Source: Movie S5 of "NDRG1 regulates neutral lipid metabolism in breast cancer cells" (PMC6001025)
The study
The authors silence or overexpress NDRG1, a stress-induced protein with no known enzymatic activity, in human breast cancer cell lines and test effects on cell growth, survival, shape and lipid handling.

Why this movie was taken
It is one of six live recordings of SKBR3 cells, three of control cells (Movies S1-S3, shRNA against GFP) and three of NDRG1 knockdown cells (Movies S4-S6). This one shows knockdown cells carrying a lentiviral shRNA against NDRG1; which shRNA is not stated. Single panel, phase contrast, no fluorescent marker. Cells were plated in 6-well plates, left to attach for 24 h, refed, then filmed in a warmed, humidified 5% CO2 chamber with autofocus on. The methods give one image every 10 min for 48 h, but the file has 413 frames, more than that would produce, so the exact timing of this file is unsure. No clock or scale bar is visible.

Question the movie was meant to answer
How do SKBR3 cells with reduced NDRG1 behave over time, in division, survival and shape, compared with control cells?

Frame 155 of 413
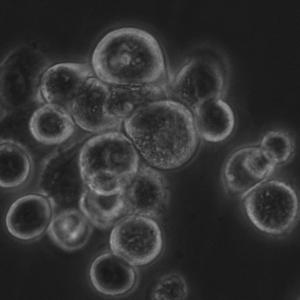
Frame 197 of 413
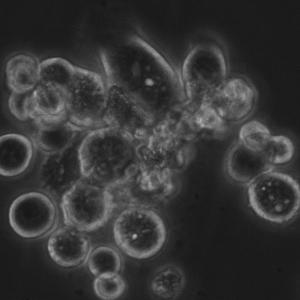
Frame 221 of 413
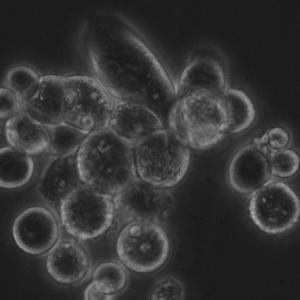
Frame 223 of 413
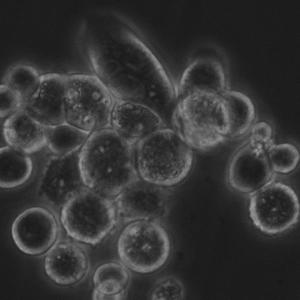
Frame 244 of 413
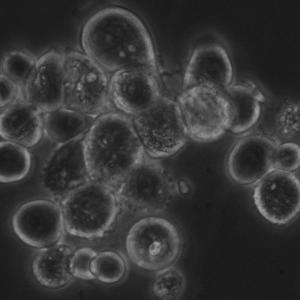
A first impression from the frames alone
Several cells spread briefly, then round up and divide: transient adhesion may mark or permit mitotic entry. Seen: the left-hand chain cell fans out a skirt at 246-248, rounds, shows a plate at 265-266 and cleaves at 268-269. The smooth lower-left cell flattens enough at 271-283 to show a nucleus-like outline, is a sphere by 295 and has split by about 318-331. The upper-left flat cell and the coarse daughter's neighbour follow a similar order, and the uppermost cell is broad at 318-354 before its sphere and cleavage. Established: adherent cells need matrix contact to progress through the cycle and shed much of it before mitosis. Inference: in a population that is mostly round, a short spreading episode could be the step that lets a cell complete its cycle, so weak spreading would limit division. Counterexamples: the lower smooth cell divides at 176 from a round state, and the two left-hand cells spread and retract before 105 without dividing at that time.

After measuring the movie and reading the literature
Some knockdown cells flatten before dividing; others don't
In three films of NDRG1-depleted cells about five divisions followed a visible flattening and five did not, and several cells flattened without dividing, so the films do not show that flattening is needed for division.

Limits first: no cell was followed through a whole cycle, nothing marks adhesion or cell-cycle stage, and no population statistic was run. What follows is about visible shape in three knockdown movies.

Attached cells normally flatten in interphase and become spheres to divide. NDRG1-depleted SKBR3 cells are mostly round, so the first reader asked whether a brief flattening lets a cell divide.

The sequence is real in part. In the main movie the left-hand chain cell carries a skirt at 236-252, is round by 256-260, shows a plate at 265-266 and separates at 268-269; its outline falls by about a third. It was oval earlier, with the strongest spreading only from about 230, so "brief" is fair. The upper-left cell is flat at 130-158, round by 166, divided by 178. The lower-left cell follows weakly. The coarse daughter's neighbour shows no clear flattening; the uppermost cell's main spread is more than 150 frames before an unclear break-up.

The best support is in Movie S6: a long-round cell spreads at 318-329, about doubling its outline, rounds at 331 and cleaves near 345. Its partner is flat for over 100 frames, then rounds and divides.

Against a requirement, five cells divide from a round state: the lower cell of the main movie, two in S4 and a pair in S6. Because a burst lasts only about 12 frames, I tracked all five in every frame. None exceeded 1.4 times its final round area, while the same measurement finds the S6 burst and the chain cell. The S6 pair had been flatter earlier, so earlier spreading is not excluded. Four spreading episodes were not followed by division within the time watched. The hand count is five divisions with spreading, five without, two unclear.

The simplest account is that some depleted cells keep the cycle that controls show and that the authors describe for controls. Published work covers both halves: adhesion area rises into S phase and falls in G2, and cycling cells kept round by actin drugs still pass through S, G2 and M.

One small point is left. The paper says knockdown cells "retain a round morphology throughout the cell cycle" and shows round stills; movies S5 and S6 contain exceptions. Whether these cells are incompletely depleted cannot be told.

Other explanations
(a) Spreading permits or triggers mitotic entry (about 5%). For: an S6 cell round for over 100 frames spreads at 318-329 to about 3200 px2, rounds at 331, cleaves near 345. Against: 5 round dividers with no burst, 4 spreading episodes without division. 
(b) A late-interphase burst is associated with, but not needed for, mitosis in some cells (about 10%). For: S5 chain and S6 cells. Against: 2 clear bursts only; no base rate measured in non-dividers. 
(c) Focus or neighbour geometry (about 5%; possible for S5 lower-left and the coarse daughter's neighbour). Against for the clear cells: skirt, halo and nuclear visibility change while neighbours stay sharp.

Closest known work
PMC6001025 (source, opened at passages): same sequence in controls; says knockdown cells stay round.
Nearest outside paper, PMC3535415 (opened at passages): cycling cells rounded by actin drugs in G1 still enter S phase and progress through G2 and M; same answer on whether spreading is needed, but with drugs and synchronised cells.
PMC6122981 (opened at passages): adhesion-complex area rises G1 to S, falls in G2 before rounding; HeLa and U2OS.
PMC3741384 (abstract): normal cells need adhesion for G1 and cytokinesis; cells with a defective G1 checkpoint cycle in suspension. PMC10104879, PMC9106588 (abstracts): adhesion loss at mitotic entry.
Left as new: only that some NDRG1-knockdown SKBR3 cells still spread, and that two spread briefly just before rounding.

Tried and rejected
First outlines of the S5 lower cell used a wrong centre and were discarded, redone in checks. My earlier view that the chain cell's spreading was simply long-lasting was narrowed after dense tracking showed a late increase. Contours jump on touching neighbours and debris (S5 lower-left at 304; chain cell at 200-205). Frame interval is uncertain, so times stay in frames.

